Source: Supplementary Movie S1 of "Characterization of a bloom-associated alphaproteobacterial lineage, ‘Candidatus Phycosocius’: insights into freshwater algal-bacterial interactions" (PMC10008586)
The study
The authors cultivate a bacterium, BOTRYCO-1, that lives with the colony-forming freshwater green alga Botryococcus braunii (isolate Ba10, from a bloom in a reservoir in Myanmar). They describe its cells by light and electron microscopy, sequence its genome and compare it with related bacteria found with freshwater algae.

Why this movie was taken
It is part of the basic description of the living bacterium, here in liquid medium; a second movie deals with the bacterium and the algal colony. BOTRYCO-1 was grown together with B. braunii in AF-6 medium at 25 °C under continuous white light. The view is a single grey transmitted-light panel with no fluorescent marker or label. The paper's light microscopy used an Olympus IX71 with a DP72 camera; the objective and contrast method for this movie are not stated. There is no scale bar or clock, and the frame interval is not given (170 frames).

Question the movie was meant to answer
What do individual BOTRYCO-1 cells look like in liquid medium, and do they change position or orientation over time, and if so, how?

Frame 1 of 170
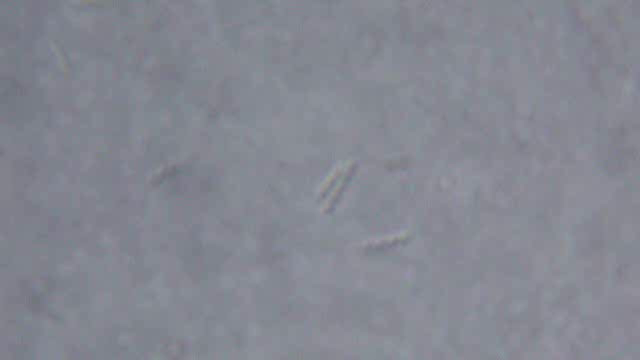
BOTRYCO-1 is an alphaproteobacterium that lives alongside Botryococcus braunii, a colonial alga that secretes an extracellular matrix rich in hydrocarbons and polysaccharide. A bacterium in this setting probably feeds on carbon the alga releases, and a related Phycosocius strain is known from other work to live on the colony surface and promote algal growth. Reaching such a colony could depend on active swimming, with the cell turning a flagellum or a helical body against the water, or on passive drift and contact. The movie tests this on single cells in liquid, away from the alga.

At the start, the bacteria are slender, elongated cells suspended apart from any visible colony. Two lie side by side and nearly parallel, which could mean recent siblings, adhesion or chance. A third, below them, points in a different direction and has a scalloped outline, hinting at a wavy or helical body, although compression could exaggerate the scallops. Fainter, blurred rods nearby probably lie at other depths, so the cells seem free to occupy a volume of liquid. One frame cannot show motility. Directed runs or rotation about the long axis would point to propulsion, whereas small random jiggling and tumbling would fit Brownian motion, and shared displacement would indicate flow.

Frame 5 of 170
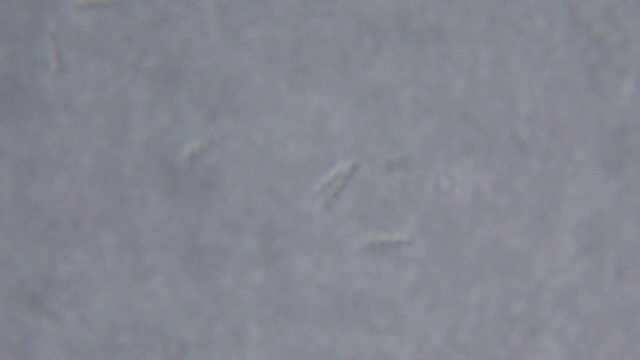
One bacterium, left of the paired cells, is probably swimming. It advances steadily toward the upper right by about one of its own lengths, and its path lies close to its long axis. The paired cells and the single cell below them hardly move, so bulk flow is a poor explanation. Steady travel in one direction also fits thrust better than Brownian jitter, although four steps make a short track. A rotating flagellum is the likely motor, but none is resolved here. The swimmer also turns from dark to bright, so it is probably changing depth as it travels.

The other cells mainly reorient. The rod near the upper left swings closer to vertical and the lower cell levels slightly, turns small enough for thermal rotation or weak flagellar activity. The pair stays together, consistent with adhesion or shared confinement. The lower cell's scallops soften but remain along its lower edge, so a wavy or helical body is still possible.

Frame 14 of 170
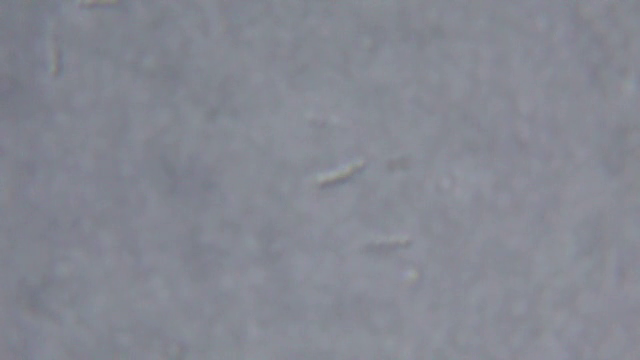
The swimming bacterium keeps going, which strengthens the case for propulsion. It covers about three body lengths in nine frames at a fairly even pace, while the lower cell and the upper-left rod stay almost in place, so flow cannot be carrying it. Its path bends from obliquely upward to nearly horizontal, and its body turns with it. Rotational diffusion, an uneven flagellar thrust or a nearby surface could produce such a curve; no stop or reversal is seen. It also grows fainter, so it is probably leaving the focal plane.

The central pair now reads as one rod. The two arms, which met at the upper right end, lose their separation as the lower arm fades, leaving a single, sharper body. A partner could have pivoted into overlap or tilted out of focus, or one tilted cell may have looked double. My earlier inference of a stable adhering pair is therefore uncertain, and nothing here shows division or a partner swimming away.

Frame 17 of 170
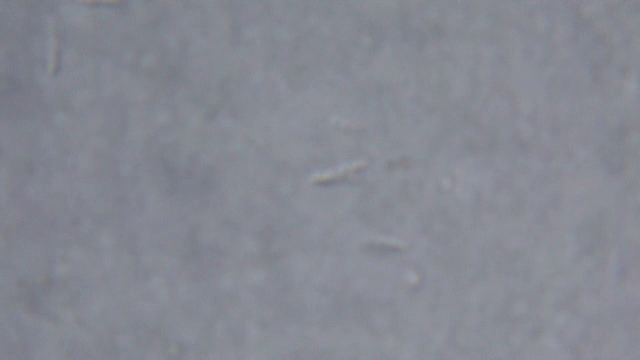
The bacteria keep showing two kinds of behaviour: one travels while its neighbours pivot roughly in place. The swimmer, now faint above the central rod, advances about half a body length to the right. Its body tips slightly downward, extending the clockwise curve of its track and supporting self-propulsion with gradual turning. In the last step it stops advancing while the lower cell and central rod each still turn by a few degrees, so this cell probably hesitates or tilts in depth.

The lower bacterium rotates by roughly 15 degrees, its right end dropping while its centre barely shifts. Thermal rotation could do this, as could a weak or tethered flagellar motor. Its scallops are faint here, which leaves its body shape open.

The central rod lengthens slightly and shows a small step at mid-length, too quickly for growth. Two overlapping cells may be sliding apart, which would keep a pair possible, or one bent cell may be tilting into the focal plane.

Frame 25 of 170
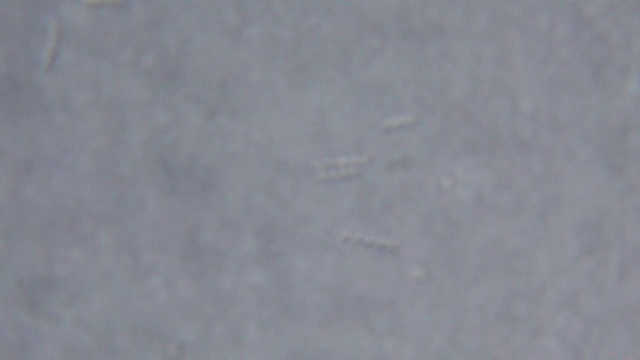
The bacteria still show one persistent traveller among cells that mostly pivot. The swimmer advances another one to one and a half body lengths to the right, keeping roughly along its axis and sharpening as it probably returns toward the focal plane. Its leading end now tips upward, so the clockwise turn has not persisted, which fits gradual wandering better than steady circling. Its projected speed is about half what it was; weaker thrust or travel partly in depth could explain that.

The central body resolves again into two near-parallel rods, making overlap of two cells more likely than one bent cell. They separate too quickly for division and then remain close, perhaps through adhesion.

The lower bacterium swings counterclockwise by about 20 degrees, then back, while sliding left by about a third of its length close to its own axis. Thermal rotation could explain the swing, and the slide could be a weak run. Evenly spaced scallops now sharpen on the swimmer, the lower cell and the central rods together, so they probably belong to the cells and suggest wavy or helical bodies.

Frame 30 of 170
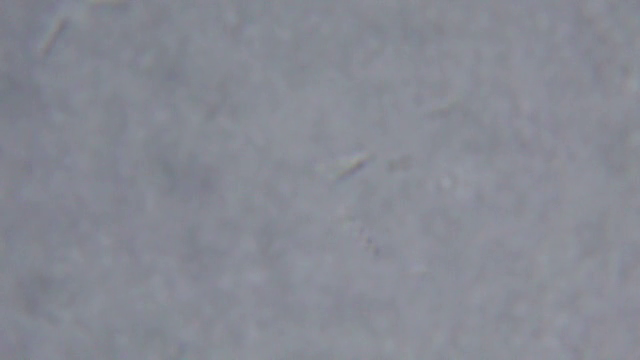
The swimmer sustains its thrust, covering a little over one body length to the upper right in five frames, close to its own axis. It has recovered part of the speed it lost but stays slower than in its first run. It fades as it goes, probably leaving the focal plane.

Its neighbours mostly reorient. The lower bacterium's right end drops through about 40 degrees while the cell slips up and left by roughly a quarter of its length, and the upper-left rod tilts clockwise from near vertical by about 20 degrees. One central arm instead swings counterclockwise, so a shared swirl of liquid is unlikely. Thermal rotation could suffice, though the lower cell's turn and slip leave room for weak flagellar drive. Its scallops keep their spacing as it turns, which supports a helical body.

The central rods open into a V joined at the upper right end; then the upper arm fades. The same hinge appeared early on, suggesting contact or tethering between two cells at one pole.

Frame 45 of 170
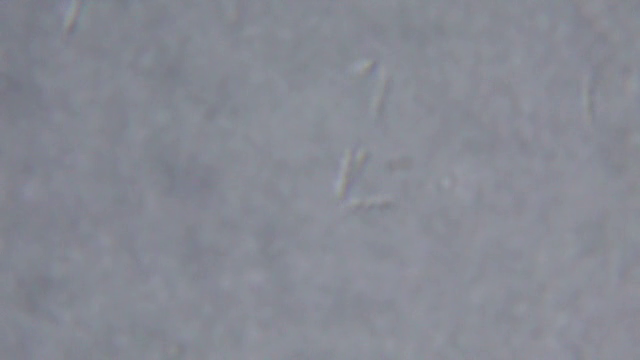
Swimming now appears in more than one bacterium. As the first swimmer fades from focus, two other cells enter: one descends above the central pair, while another climbs on the right, curving toward vertical. Each covers over one body length in about five frames, close to its own axis. Their opposite directions argue strongly against bulk flow, and self-propulsion, probably flagellar, explains both.

The lower bacterium turns clockwise through about 130 degrees, without a visible reversal, while moving toward the pair by roughly half a body length. One end leads it up and then round to the right, so this looks like a slow, tightly curved run rather than the thermal rotation I suggested earlier. Neither end stays fixed, so a simple polar tether fits poorly. The upper-left rod instead rocks one way and back.

The central rod swings counterclockwise and again resolves into two, now converging below and open above. This weakens the fixed upper-right hinge and favours two cells shifting in overlap or depth.

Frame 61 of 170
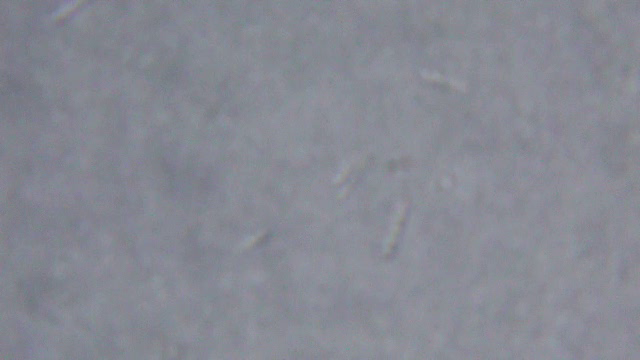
The bacteria now show a long swim that brushes past others and then reverses. The descending swimmer meets the upper end of the central rod, passes within a few frames and continues to the lower left at a fairly even pace. It is not visibly captured, although two cells crossing at different depths would look similar. Around frame 59 it stops, then backs up along its own track by most of a body length in two frames without turning around. Only one rod is present in each frame, with the same slant, so a second cell is unlikely. Reversed flagellar rotation, known in other polarly flagellated bacteria, is the likely cause.

The bright cell above the pair first lengthens as it probably tilts into the image plane, then travels right for about one and a half body lengths, more slowly. The climbing cell leaves the field.

The lower bacterium turns clockwise by about 110 degrees overall, rocking back briefly near frame 50, while shifting roughly half a body length. This strengthens active torque without excluding diffusion. A central rod and fainter partner persist after the crossing, favouring two cells.

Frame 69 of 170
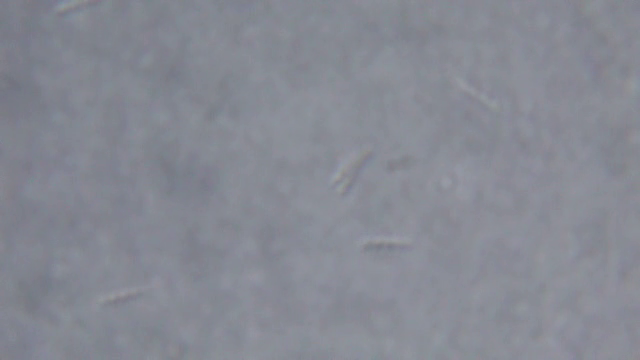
Two bacteria swim while the lower one turns again. The rod at lower left resumes its forward run from where it had backed up, retraces its path and covers about three body lengths away from the pair, its body and track both flattening as they curve toward horizontal. This back-up and restart by one cell makes a reversing motor likely. The swimmer above the pair moves less than one body length to the lower right, bending downward, at roughly a quarter of that speed. Thrust therefore probably differs between cells, though travel in depth can hide speed.

The lower bacterium rotates clockwise by about 75 degrees, fastest in the first few frames, then slows to near horizontal. It briefly looks short mid-turn, so it probably tilts in depth. A third clockwise turn favours active torque, perhaps from a flagellum working near a surface, but no flagellum is resolved.

The central rods again join at the upper right and splay below, reviving a possible polar contact between two cells.

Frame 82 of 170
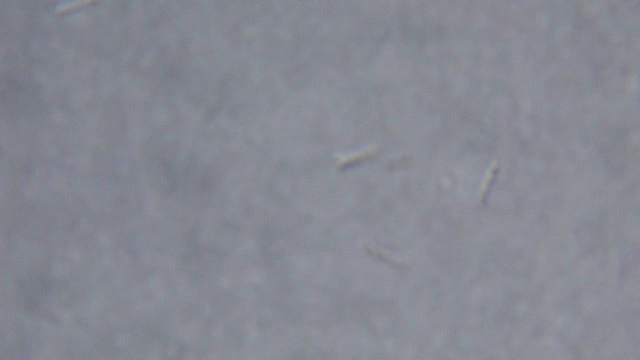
The swimmer above and to the right of the pair gives a second, longer example of a reversing motor. It edges forward, backs up by roughly half a body length without turning around, then moves forward again and swings clockwise by about 70 degrees, speeding up as it descends more than two body lengths. Caulobacter and some Vibrio, which carry one polar flagellum, move forward, backward and then turn in a flick as the motor switches (PMC4302598, PMC4640873); this cell's restart and turn look similar, though the turn is spread over several frames. No flagellum is resolved here. The cell dims during the back-up but can be followed in every frame. The lower-left swimmer simply keeps going until it is lost near the edge.

The central V turns clockwise as a unit by roughly 30 to 35 degrees, its joined end shifting little while the open arms close up. That favours polar contact over chance overlap. The lower bacterium turns clockwise by about 30 degrees, pivoting near its left end, so the polar tether I judged a poor fit is possible, at least briefly.

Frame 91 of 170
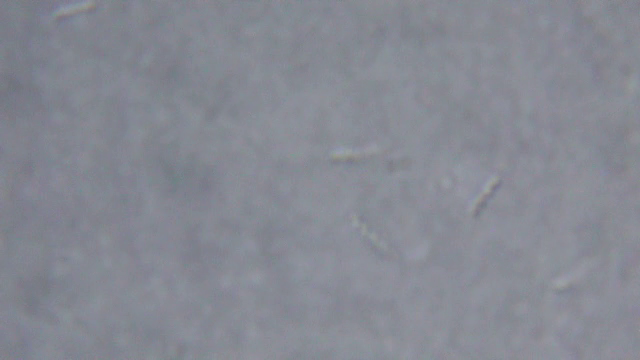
The swimmer that had been descending to the right of the central rods has now nearly stopped, so a single bacterium can shift between running and near-rest. It advances only about a third of a body length, mostly early, while rotating clockwise by roughly 15 degrees. It stays sharp, so travel in depth is a poor explanation for the lost speed. The flagellar motor may have paused, or the cell may have touched a surface; neither is resolved.

The lower bacterium does the opposite. It first flattens and looks short, probably tilting in depth, then turns clockwise by about 30 degrees and slips roughly half a body length up and left, close to its own axis. This suggests a weak run. Its left pole travels farthest, which argues against the left-end tether I suggested.

The central V closes into one longer, nearly horizontal rod, so the arms have probably come into line or overlap. Another cell sharpens at lower right with little lateral travel, probably entering focus from another depth.

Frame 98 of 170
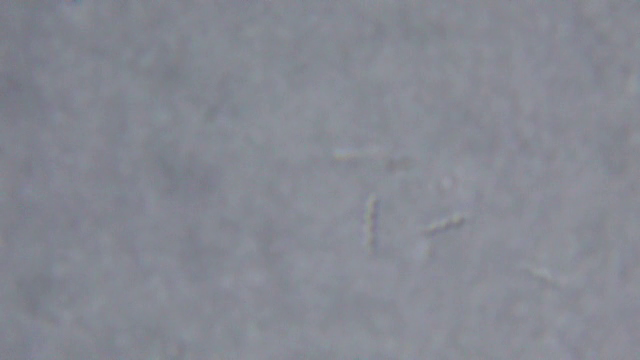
The bacterium to the right of the central rods resumes a slow run, so its near-rest was temporary and a lasting attachment to a surface is unlikely. It travels about one body length to the lower left, in small steps and a longer last one, while its body and track curve clockwise by roughly 35 degrees. Flagellar thrust has probably recovered, though no flagellum is resolved.

The lower bacterium turns clockwise by about 50 degrees to upright, with its upper end leading as the centre creeps upward, so its weak run probably continues. It is now back within about a third of a length of where it was near frame 37, with the same heading, having turned through a full clockwise circuit. The lower-right cell also turns clockwise, briefly looking short as it probably tilts in depth, and drifts left by over half a length. Shared handedness could reflect flagella turning near a surface, as in other bacteria, but the upper-left cell swings counterclockwise before passing from view, which argues against a common swirl. The central rods barely move and fade slightly.

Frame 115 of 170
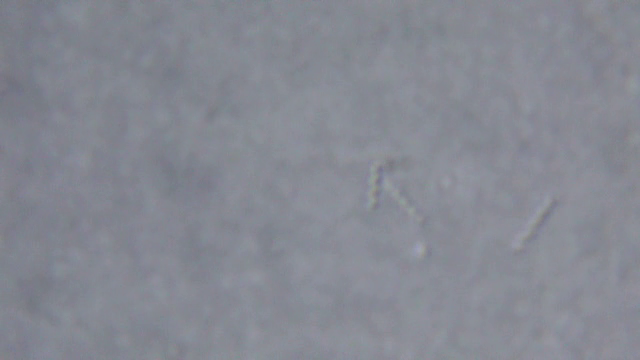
Three bacteria now follow tight clockwise arcs, strengthening the idea that their flagella work near a surface. In Pseudomonas putida near glass, cells pushed by a polar bundle always veer right, while pulled cells veer left or go straight (PMC5711944); here neither wall nor flagellum is resolved. The swimmer moves left, then curves upward, covering about one and a half body lengths while turning by roughly 110 degrees. The lower-right cell climbs by almost one length while turning about 100 degrees. Each keeps one end leading, so these look like curved runs rather than passive spinning, though diffusion could contribute.

The lower bacterium turns by about 130 degrees without visible reversal and shifts over half a length up and right. The end that was uppermost leads it up, then right, so it too is on a slow curved run. The swimmer crosses its trailing end and continues, so any contact does not capture it; the cells may simply overlap at different depths. The central rods fade almost completely with little travel, probably leaving the focal plane.

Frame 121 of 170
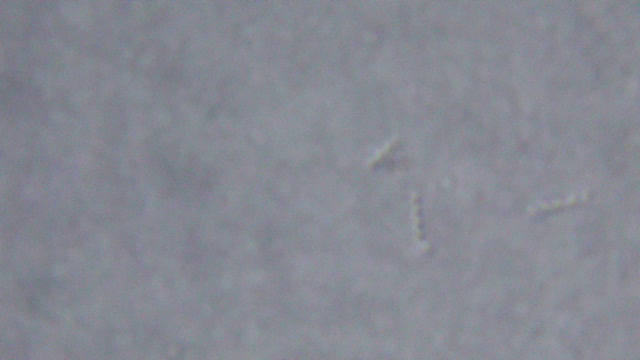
Three bacteria keep turning clockwise while heading different ways, which continues to favour flagellar thrust near a surface over a shared swirl of liquid. The swimmer climbs about two-thirds of a body length past the faded central rods, turning by roughly 50 degrees before rocking back a little; it also looks shorter, so it is probably tilting in depth. The right-hand cell advances about half a length to the upper right and flattens by about 40 degrees, with a slight rebound at the end.

The lower bacterium moves about half a length down and right, turning by roughly 35 degrees until its lower end meets or overlaps a small particle. The end now in front is the one that led it upward and then rightward before, so its heading has followed its body round one continuous arc and no reversal is needed. In Pseudomonas putida, pushed and pulled cells curve opposite ways near glass (PMC5711944), so an unchanged leading end and an unchanged turn fit together. Lasting attachment to the particle is not shown.

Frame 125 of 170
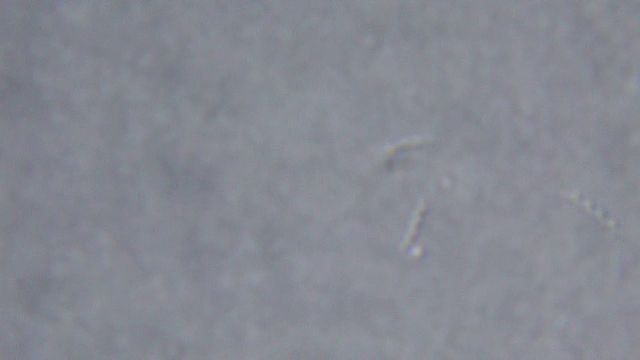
The three active bacteria all continue turning clockwise, so the shared handedness persists and still fits flagella working near a surface, though neither is resolved. The right-hand cell gives the clearest run: it advances about half a body length, mostly rightward, while turning by roughly 50 degrees. It turns in every step, so the earlier rebound was brief. Its body shows a row of evenly spaced scallops, as expected of a helical cell.

The swimmer pushes its right end forward as it turns by about 20 to 30 degrees. It lengthens, probably levelling back into the image plane, and now looks arched. The body may be gently curved or flexible, but it overlies the faded central rods, which could create that outline.

The lower bacterium turns by about 25 degrees as its leading lower end slides past the particle. The particle shifts slightly the same way. The cell may nudge or loosely hold it, or the particle may simply jiggle thermally; their growing separation argues against firm attachment.

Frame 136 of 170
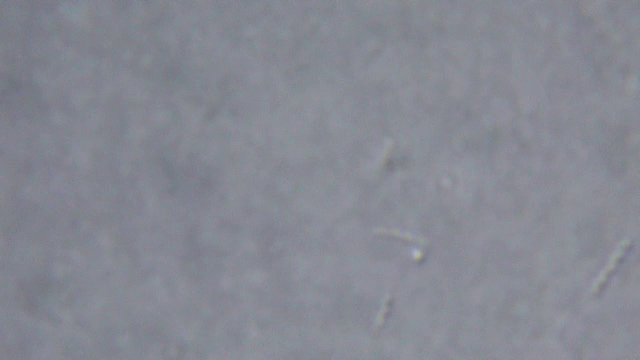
The bacteria keep turning clockwise, which still suits flagella working near a surface, though neither is resolved. The right-hand cell shows it best: its lower end leads it about one body length along an arc that bends from rightward to downward, while the body turns by roughly 90 degrees. Its two edges wave together at a fixed spacing, the outline of a helical body rather than a straight rod.

The lower bacterium turns by about 90 degrees with little net travel. The end that was lowest leaves the particle and still leads as it swings round to the left, while the other end sweeps round beside the particle, so attachment at one pole is unlikely. The particle only jiggles slightly, consistent with thermal motion.

The swimmer separates from the central rods, so the arch I read as possible bending was two overlapping cells. It moves right by over one and a half lengths, slowing, and fades, probably by leaving the focal plane.

A short-looking newcomer, perhaps tilted in depth, swims in from below nearly along its axis, then almost stops. This again suggests that runs can pause.

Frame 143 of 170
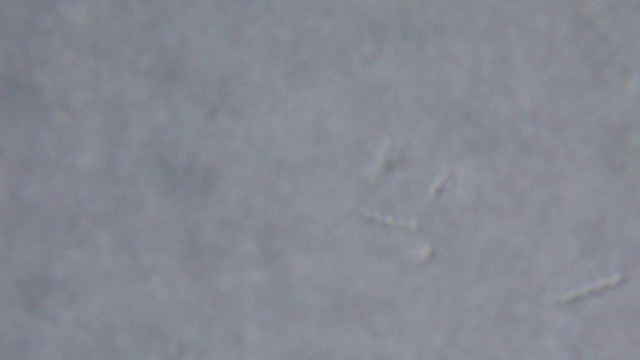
The bacterium that came in from below resumes its run, so its near-stop was brief. It travels just over two lengths of a typical neighbour, up and slightly right, at a fairly even pace and close to its own axis. It crosses the right end of the lower cell and continues without capture. The central rods do not travel, so flow cannot explain the run.

Around and after the crossing, the lower bacterium shifts up and left by about a third to half of a body length, while the particle shifts slightly right and loses focus. The swimmer may have pushed them or stirred the liquid. The lower cell, however, moves toward the end that was already leading it, so its own slow run could suffice. Only its long clockwise turn stalls, to a few degrees of rocking.

The right-hand cell turns clockwise by about 35 degrees, with one brief swing back, and moves down and left. Its successive up, right, down and left headings nearly complete a loop, strengthening the case for flagellar swimming near a surface.

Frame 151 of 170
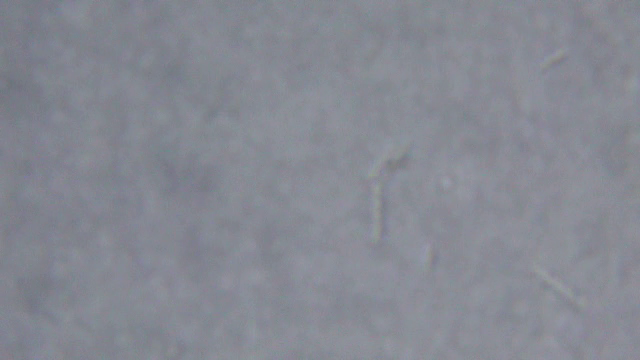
The bacteria keep swimming and turning clockwise, at very different rates. The upward swimmer sustains its run for almost three lengths of a typical neighbour at a fairly even pace, while its body and track bend gently clockwise by about 25 degrees. Its broad curve could mean it swims farther from a surface, though rotational diffusion may be enough.

The lower bacterium resumes turning, by about 75 degrees without visible reversal, while its centre moves only slightly. Its stall in turning was therefore temporary, and active torque remains the best explanation. Its leading end, now uppermost, finishes beside the central rods, but contact or overlap cannot be separated.

The right-hand cell advances leftward by over half a length and turns about 55 degrees, with one brief backward swing. This continues its loop and the wall-biased swimming explanation. The nearby particle now looks like a short upright rod, so it may be another bacterium tilted in depth.

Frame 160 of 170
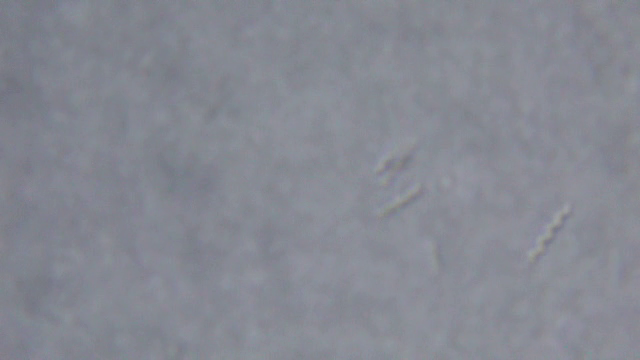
The right-hand bacterium now completes its clockwise loop, the strongest evidence here for sustained, curved swimming. Its upper end leads it left, then upward and slightly right by almost one body length, while the body turns by about 85 degrees. After its earlier headings this closes a full circuit about one and a half body lengths across, as expected of flagellar thrust near a surface, though neither is resolved. Its strong, even scallops have kept one spacing, about a quarter of the body length, at every heading round the loop, which an image grid would not do. The body is therefore probably helical.

The lower bacterium turns clockwise by about 55 degrees and moves up and right by less than half a length. Its upper end still leads, and around frame 155 this cell also closes a circuit, one less than its own length wide. Its upper end leaves the central rods, so any contact there was not lasting. The nearby short rod instead tilts slightly counterclockwise, arguing against a shared swirl.

The upper-right swimmer covers about one length, then hesitates before passing from view near the corner. A motor pause or travel in depth could explain that slowing.

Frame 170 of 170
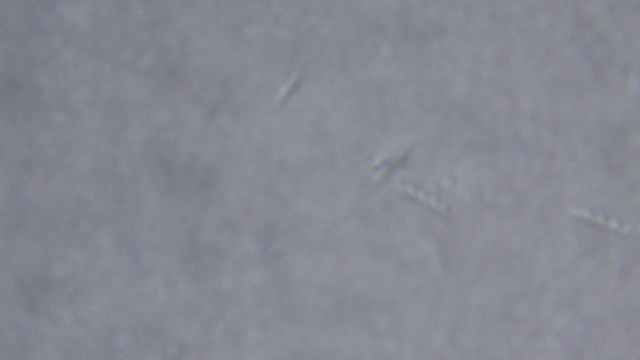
BOTRYCO-1 cells are still swimming and turning clockwise as the movie ends. The right-hand bacterium begins a second circuit: its upper end leads it about 0.8 body length rightward while its body turns by roughly 75 degrees. The lower bacterium turns by about 60 degrees and moves half a length right, led by the same end as before. A newcomer enters from above and runs down and left along its axis for about two of its own lengths in five frames, bending gently clockwise. These opposed headings exclude simple flow and fit flagellar thrust, with the tight loops probably shaped by a nearby surface; neither is resolved.

The central V reappears, joined at the upper right, about one body length to the right of where it began. The rods had been creeping that way, so two cells in lasting polar contact remain plausible, though their identity is not certain. Scallops brighten and dim as the turning cells change angle but keep their spacing, so these are best read as helical bodies. In the pond, such swimming could help cells find an algal colony, but no search or attachment is shown here.

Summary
BOTRYCO-1 cells are slender, evenly scalloped and probably helical, and they swim independently in liquid. Thrust probably comes from a rotating flagellum, though none is resolved. In frames 1–30, one bacterium ran several body lengths close to its long axis while its neighbours mostly pivoted. By frame 45, other swimmers were heading in opposite directions, which rules out simple bulk flow. Two cells backed up without turning round and then ran forward again: one around frames 59–62, another around frames 71–76. The second nearly stopped by frame 91 and resumed by frame 98. Clockwise turning was common, though not universal. The right-hand cell completed a loop about one and a half body lengths across by frame 160. The lower cell made two circuits narrower still, around frames 37–98 and 104–156, with one end leading. Drag from a nearby surface could bend such paths.

Two central rods repeatedly formed a V, which ended about one body length to the right of where it began. They crept that way, so this is probably the same pair, but other cells crossed while they were faint (frames 115–125).

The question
The movie answers the behavioural question clearly and the shape question fairly well. The scallops keep one spacing along each cell, about a quarter to a third of its length, whatever its heading. In the sharpest frames (131, 160) both edges wave together, as a helix would and a straight rod would not; the species name in the movie's title, spiralis, agrees. Cells change both position and orientation. Axial runs appear in frames 1–30, 136–151 and 163–170, opposed headings in frame 45, and curved, looping runs from about frame 30 onward. Pauses appear around frames 91 and 136. Small rocking motions could be thermal. Without a scale or frame interval, absolute size and speed cannot be measured; flagella, nearby surfaces, motion in depth and the helix's handedness are unresolved.

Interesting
First, several cells turn persistently clockwise, and the two that loop keep the same end in front. This could mean flagellar swimming along a wall; I am moderately confident. In Pseudomonas putida near glass, pushed cells veer right and pulled cells veer left or go straight (PMC5711944). Tracking cells at known distances from each chamber wall, with flagellar staining, would test it: bulk swimmers should lose the bias, and opposite walls should reverse the turning seen from one viewpoint.

Second, two cells back up, restart and curve, while others pause. The motor probably reverses, as in Caulobacter, which swims forward, backward and then flicks (PMC4302598). Confidence is fairly high for backing up, lower for the motor switch. High-speed three-dimensional tracking of cells with labelled flagella would show it, and chemotaxis mutants could test control.

Third, the body is probably helical, which raises the question of what the shape does for swimming. In Helicobacter pylori, helical cells swim only about 7–20% faster than straight mutants (PMC10058440), so the shape may matter more in the algal matrix than in open liquid; that is a guess. Comparing speeds of helical and straightened cells in medium and in matrix would test it.

